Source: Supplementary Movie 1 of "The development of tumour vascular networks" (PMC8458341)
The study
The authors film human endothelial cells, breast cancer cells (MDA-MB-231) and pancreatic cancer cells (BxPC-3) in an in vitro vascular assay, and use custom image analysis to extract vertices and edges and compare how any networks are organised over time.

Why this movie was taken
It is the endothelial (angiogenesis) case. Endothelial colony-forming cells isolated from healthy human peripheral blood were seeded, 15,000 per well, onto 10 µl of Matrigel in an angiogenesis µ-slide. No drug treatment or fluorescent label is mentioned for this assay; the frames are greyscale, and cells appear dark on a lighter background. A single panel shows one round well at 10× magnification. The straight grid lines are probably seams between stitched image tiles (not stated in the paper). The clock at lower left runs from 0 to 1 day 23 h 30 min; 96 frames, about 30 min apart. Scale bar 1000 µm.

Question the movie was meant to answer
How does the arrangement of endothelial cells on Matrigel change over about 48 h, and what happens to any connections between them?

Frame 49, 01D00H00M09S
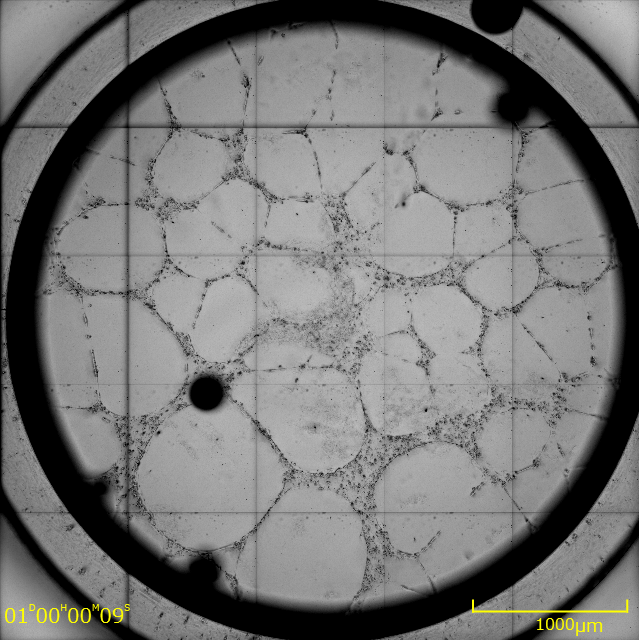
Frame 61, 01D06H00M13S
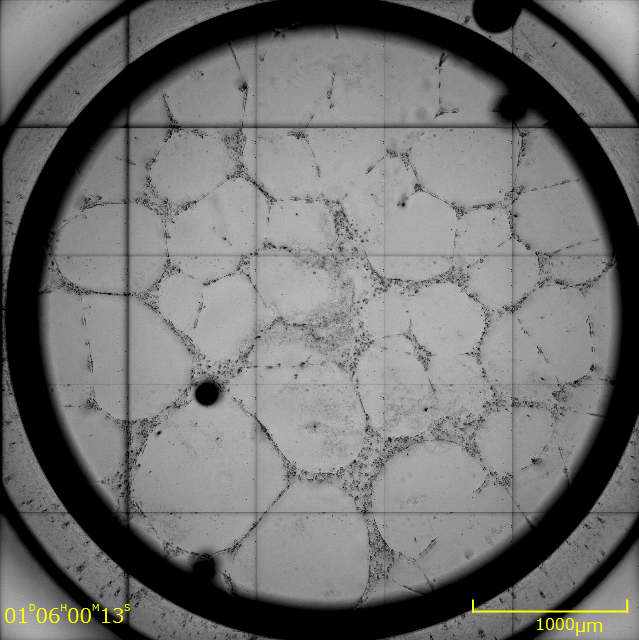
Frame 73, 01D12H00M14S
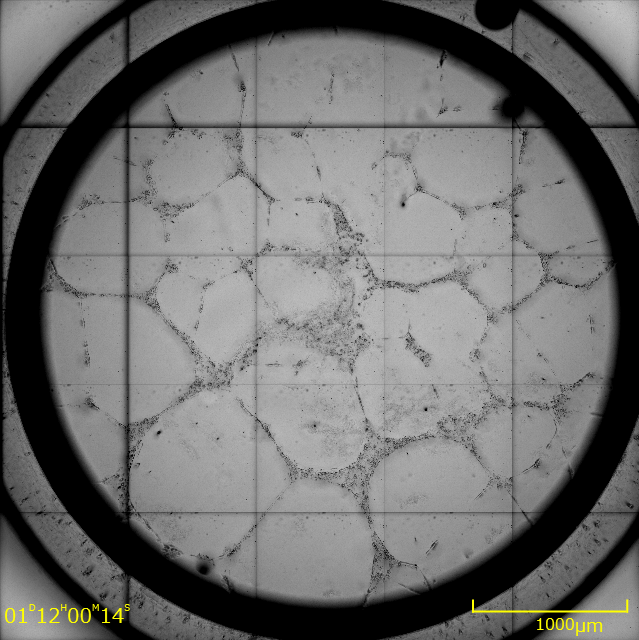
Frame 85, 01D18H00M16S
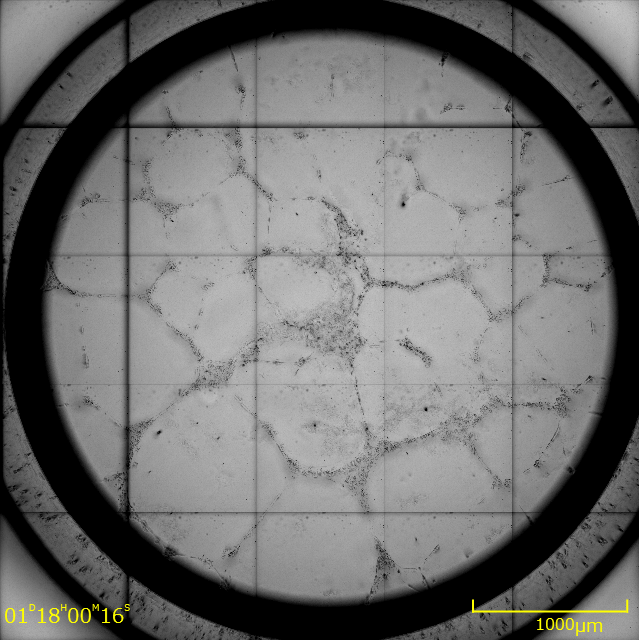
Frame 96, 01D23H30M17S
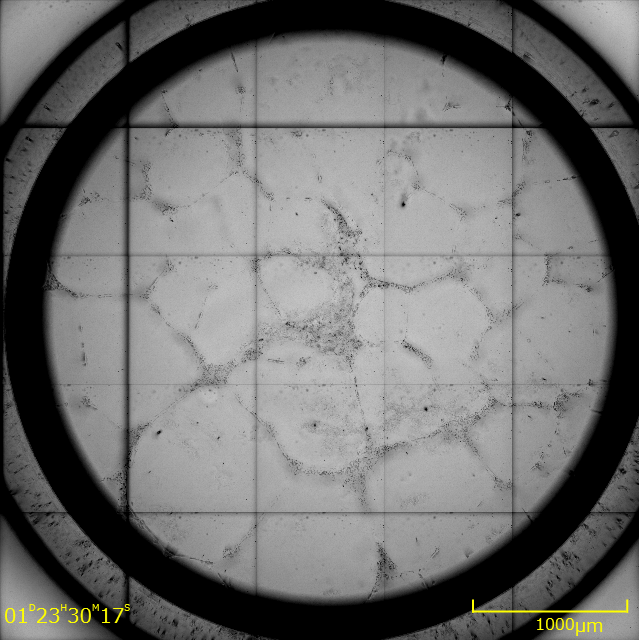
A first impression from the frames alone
Connected nodes blur late while stranded fragments stay sharp. Seen: from about 36-40 h several nodes and cords still tied into the plexus get soft, paler edges. The node near the left wall is blurred by about frame 82, yet the short segments of the broken cord just above it stay crisp, as do the forked island, the bottom triangle and specks on the gel. Inference: the blur follows connection more than distance from the wall, so a simple focus gradient does not explain it well. Cords still under tension on a curved or softened gel could be lifted off the surface, while disconnected fragments stay flat. Detachment would then follow from network tension rather than from death alone. Alternatives are local differences in gel height, or dying multilayered clusters swelling upward.

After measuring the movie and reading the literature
Late cord smudges point towards well wall
Late in this two-day film the endothelial cords pale and a soft smudge appears on the wall-facing side of 51 of 66 structures, joined or stranded alike, which looks more like slanted-light optics over thick structures than cords being lifted by tension, although the cause was not tested.

Endothelial cells on Matrigel draw into cords and later fall apart; the paper says so. The first reader noticed that late in this movie joined cords go soft while stranded scraps stay crisp, and proposed that tension lifts joined cords off the gel. Neither lifting nor its optical rival can be tested directly here, because height and focus were not recorded.

The softening is real, and the broken left cord does stay crisp. The rule about connection is weak. Fine detail fell in 14 of 19 connected and 5 of 15 stranded regions (x0.95 vs x1.08, p=0.026). Other filter scales gave p from 0.03 to 0.33, and allowing for starting sharpness, darkness and radius left almost nothing (t=0.41). Two named stranded examples, the bottom triangle (x0.82) and forked island (x0.87), softened more than the connected left-wall node (x0.97). The triangle's smudge was there before and after it was cut off.

The smudge has a direction. At the end, 51 of 66 structures were darker on the side facing the wall, against 128 of 212 for the same outlines rotated around the well. The mean difference rose from -0.002 at 18 h to 0.016, while the sideways difference ended near zero, and image tiling does not explain it. Stranded regions shared it: 13 of 14, against 15 of 19 connected, at frame 85. The pancreatic movie, whose network stays whole, shows it strongly (28 of 33, null 54 of 106); the breast movie only weakly (18 of 29, null 63 of 113).

A wall-facing side suits slanted or bent light passing through deep structures. Small wells hold a curved surface that bends light, and menisci are a known cause of focus loss in this assay. The dark well ring widened from 29 to 43 pixels over the same frames. I infer drifting optics acting on thick nodes more than on thin strands.

Several results cut against that. In this movie the smudge was no stronger near the wall (0.0138 vs 0.0176). Sharpness loss did not follow radius. At frame 95 connected regions had the larger smudge (p=0.02). By count, 27 of 37 structures already leaned outward at 18 h. Heaped cells or gel probably contribute, and raised cords in slanted light would also smudge outward, so lifting is not excluded.

The paper's five figures show network loss and thinning edges, not blur. The nearest known result is focus loss from menisci; only the smudge's direction and timing are added. Z-stacks with beads in the gel would settle it.

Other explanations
1. Tension lifts joined cords off the gel, stranded pieces stay flat (about 8%). For: detail fell in 14/19 connected vs 5/15 stranded ROIs (p=0.026); larger outward smudge on connected at frame 95 (p=0.02). Against: not robust to filter scale or covariates; two of three named stranded examples soften; direction follows the well in two movies. If raised structures were also lit at a slant they would cast an outward smudge, so direction alone does not exclude lifting.
2. Thick or dying multilayered clusters, or gel heaped under nodes, extending out of focus whatever their tension (about 22% as main cause; may also supply the depth that the favoured explanation needs). For: thick nodes smudge, thin strands do not, by eye; Matrigel networks contain cells and matrix (PMC6834294). Against: initial darkness did not predict blur (t=0.6); does not by itself give a wall-facing side.
3. Fading, death and codec smoothing alone (about 5%). For: fine contrast falls in both classes; blank-area noise fell 0.0083 to 0.0065. Against: no outward side predicted.

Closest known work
Nearest: PMC4263020 (opened) says thick matrix layers form a meniscus that causes loss of focus, a common problem in automated tube-assay analysis. Same: focus loss in this kind of assay. Left as new: only the time course and the wall-facing direction of the smudge, a technical point.
PMC10082838 (opened): curved medium in small wells refracts light more towards the wall. Same: position-dependent optics. Differs: phase contrast, no tube assay.
PMC6834294 (passages opened): contractile cells tear the cell-Matrigel composite into a network. Same: tension on Matrigel. Differs: the passages read do not describe late lift-off or defocus.
PMC9600603 (passages opened): tubes on Matrigel disintegrate after 24 h. Same: regression. Differs: no focus or lift-off.
PMC8458341 (source, opened): network breakdown only.

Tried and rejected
1. Connected vs stranded sharpness: nominal at some filter scales, lost at others and with covariates. ROIs drawn by one unblinded observer; fixed boxes hold moving cells.
2. Blur as a function of radius: none (rho 0.11). The halo~radius correlations (0.54-0.62) and outward counts of a check carry radial shading and are not used; a check gives the corrected counts.
3. Tile or seam position as cause of the smudge: rejected, except that at frame 37 tangential (0.0081) and tile-centre (0.0074) terms exceeded the radial one, so early frames are uninformative.
4. A meniscus effect strongest at the wall: not seen in the main movie (0.0138 vs 0.0176).
5. Smudge scaling with cluster area: none (rho -0.06 to 0.05).
6. Left node re-sharpening once cut off: 0.82 to 1.00 (frames 91-96), within that ROI's scatter (0.63-1.00).
7. Searches for tension-driven lift-off found nothing closer.

